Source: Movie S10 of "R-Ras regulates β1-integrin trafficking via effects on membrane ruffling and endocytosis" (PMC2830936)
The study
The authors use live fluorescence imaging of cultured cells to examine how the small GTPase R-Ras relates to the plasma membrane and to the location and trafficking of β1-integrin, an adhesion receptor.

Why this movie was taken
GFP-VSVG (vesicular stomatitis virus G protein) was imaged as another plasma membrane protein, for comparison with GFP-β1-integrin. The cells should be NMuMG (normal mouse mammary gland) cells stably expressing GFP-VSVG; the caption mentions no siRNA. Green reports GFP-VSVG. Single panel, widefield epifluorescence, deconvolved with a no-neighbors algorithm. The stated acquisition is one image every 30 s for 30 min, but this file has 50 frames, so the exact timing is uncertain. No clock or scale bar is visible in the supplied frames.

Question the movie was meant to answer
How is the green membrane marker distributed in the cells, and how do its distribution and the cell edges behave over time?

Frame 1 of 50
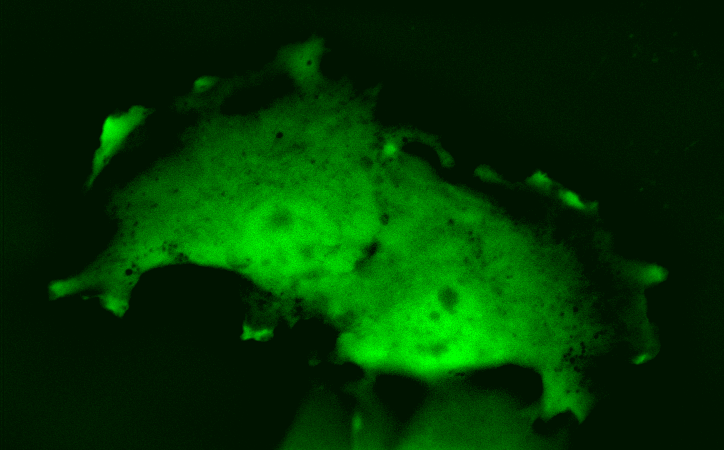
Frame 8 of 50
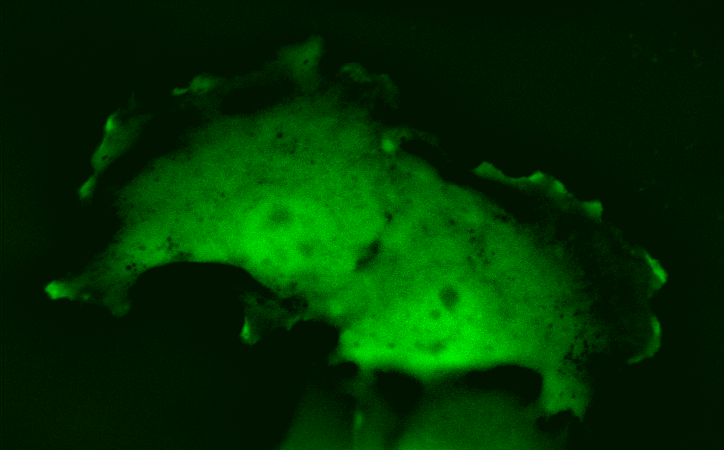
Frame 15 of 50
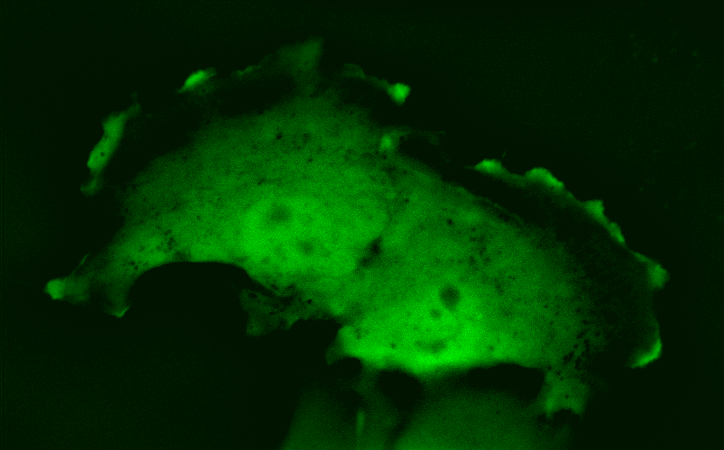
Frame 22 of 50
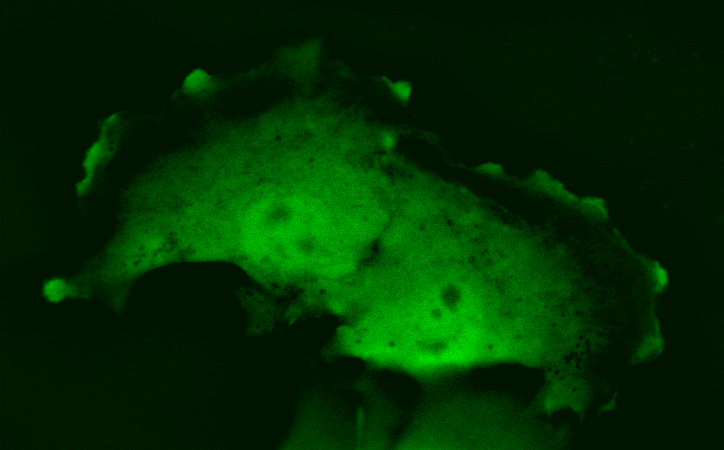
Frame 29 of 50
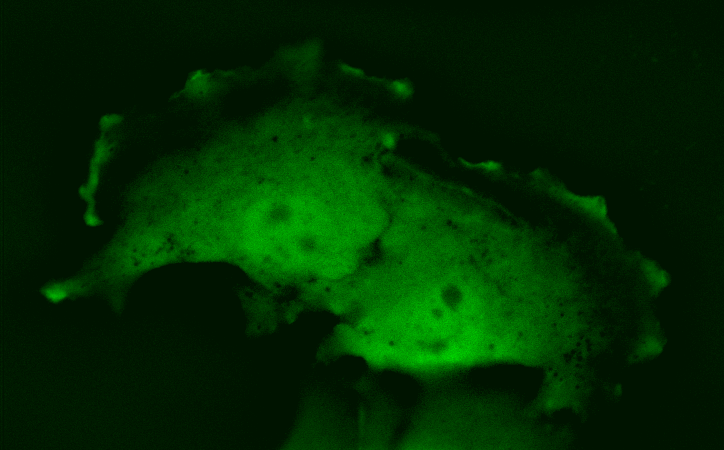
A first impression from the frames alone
The supposed VSVG reporter fills cytoplasm and nuclear regions like soluble GFP. Seen: the signal is smooth, strongest over thick centres, present over the nuclei, reduced at probable nucleoli and small cytoplasmic holes, and nearly absent in the thin lamella. No Golgi, puncta or continuous membrane outline appears in any frame. Known: VSVG is a transmembrane glycoprotein that moves through ER and Golgi to the surface. Inference: much of the GFP is probably soluble (cleaved, freely expressed, or a mismatched file). If so, edge brightness cannot serve as a membrane-protein control for β1-integrin.

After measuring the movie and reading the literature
"Membrane marker" movie looks partly like loose GFP
In the one movie offered as a plasma-membrane control, the green signal fills the interior of two live cells, and clearly the nucleus of one of them, much as freely floating GFP would, whereas four fixed cells with the same label in the same paper have dark nuclei; the cause was not tested.

The tests that would decide this (anti-GFP blot, confocal section, surface VSVG stain, nuclear photobleaching) cannot be run on these files. What follows is one movie with two bright cells.

VSVG spans the membrane and travels from ER through Golgi to the surface (established; PMC3181250), so a VSVG-GFP cell should have an unlabelled nucleus. These are the cells of Fig. 7C, labelled GFP-VSVG. In 1 of 2, the left cell, a bounded nucleus is visible and is 1.39 ± 0.02 times brighter than nearby cytoplasm in 50 of 50 frames. It contains a stable dark body at 0.60 of nucleoplasm, probably a nucleolus. The right cell has similar dark bodies but no visible nuclear edge. Both bodies show dark holes instead of bright puncta, the reverse of 3 of 3 other fusion-protein movies, although two of those differ in protein and stated processing.

The paper's fixed GFP-VSVG cells have dark nuclei in 4 of 4 by eye. This cuts both ways. It shows that correct fusion is recognisable in widefield, but also that the line as a whole is not simply soluble GFP. Fig. 7D likewise shows bright puncta in GFP-VSVG cells. Permeabilisation might have removed soluble GFP from the fixed set; this is untested.

The best reading is that a soluble GFP pool dominates these two cell bodies: about 0.8 for the left cell, 0.7 for both. Its origin is unknown.

The first reader's conclusion about edges must be narrowed. The dark lamella is clipped at the display floor and is not evidence. Soluble GFP alone does not comfortably explain the ruffles. Toy settings that match the nucleolus give 0.31-0.52 of nuclear brightness for a 2 µm ruffle, against observed medians of 0.59-0.73 and peaks of 0.98-1.28. A 4 µm ruffle reaches 0.94, and published ruffles are about 0.83 µm thick, thinner than the toy. Adding a membrane pool fits the ruffles but predicts a visible lamella, which clipping prevents checking. A mixture is therefore favoured, and edge brightness is a confounded membrane readout, not a useless one.

The consequence is modest. Lateral exit of VSVG from ruffles without vesicles may, in this example, be partly cytosolic signal; ruffle collapse was not measured. The GFP-alone control is a non-ruffling Cos-7 cell. The image is printed in Fig. 7C but described as bulk plasma membrane, and the passages read do not mention nuclear signal. The nearest opened paper, PMC2447460, already documents mislocalised GFP fusions. Only this instance is new.

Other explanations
- Soluble pool plus a membrane pool that matters at ruffles (about 0.55 overall; the preferred form of the claim): for, toy ruffle values and green ruffles in fixed cells. Against, the mixed model predicts a visible lamella; clipping prevents a check.
- Soluble GFP only, including mislabelled or GFP-only cells (about 0.2): for, nuclear filling. Against, ruffles are brighter than the matching toy settings, and Fig. 7C labels these cells GFP-VSVG.
- Out-of-focus plasma membrane/ER over a dark nucleus (about 0.12): for, widefield thick cells and no resolved nucleus in the right cell. Against, nucleus/cytoplasm 1.39 and stable holes in the left cell; dark nuclei in fixed cells.
- Other (about 0.13): for example the dark bodies are vacuoles, likelier in the right cell than the left.
- Fixation or permeabilisation removed soluble GFP from fixed cells: untested; could explain the live/fixed difference and is compatible with the preferred reading.
- No-neighbors processing: likely explains the black lamella and exaggerated edge contrast; it does not explain a filled nucleus.

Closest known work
- Nearest opened, PMC2447460: GFP-tagged proteins, including receptors, can mislocalise depending on tag end; an empty nucleus is used as a sign of correct placement. Same kind of failure; differs in proteins, cells and cause (masked signal sequences, not free GFP). What is left as new is only this instance: a published VSVG control with a filled nucleus in 1 of 2 cells.
- PMC2830936 (opened, source): prints the image in Fig. 7C, interprets it as plasma membrane.
- PMC3181250 (opened): temperature-sensitive VSVG-GFP in HeLa goes ER to Golgi to plasma membrane; the expected pattern.
- PMC6053083 (opened): GFP in HeLa nuclei shows a concentration gradient at the nucleolus border; same signature, not an artefact report.
- PMC8042924 (opened): ruffle thickness mean 0.83 µm with variable height. This is thinner than the 2 µm-wide toy ruffle, so it weakens the soluble-ruffle argument.
- PMC2925818 (opened, keyword passages only): nothing relevant.
- PMC8418531 (abstract only, not opened): artefacts at thin cell edges.

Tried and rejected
- Bleaching to separate pools: 0.58-0.63 everywhere, not diagnostic.
- Lamella darkness as evidence for soluble GFP: rejected, clipped at floor.
- Soluble-only explanation of ruffle brightness: my first report said it reproduces the observed range. Withdrawn as too strong: settings matching the nucleolus under-predict the 2 µm ruffle, and the toy ruffle is 2 µm wide, thicker than the 0.83 µm in PMC8042924.
- Strong-subtraction membrane-plus-ER toy runs gave negative or unstable ratios and were not used.
- The toy soluble model needs an assumed 0.7 cytoplasmic density to reach nucleus/cytoplasm near 1.39; the plain version gives 1.10-1.15.
- S11 has no evident nucleus in its crop; S3 and S4 are GFP-R-Ras and not stated to be deconvolved. Texture comparison is supporting only.
- S13.PDF nuclei were judged by eye, not measured.

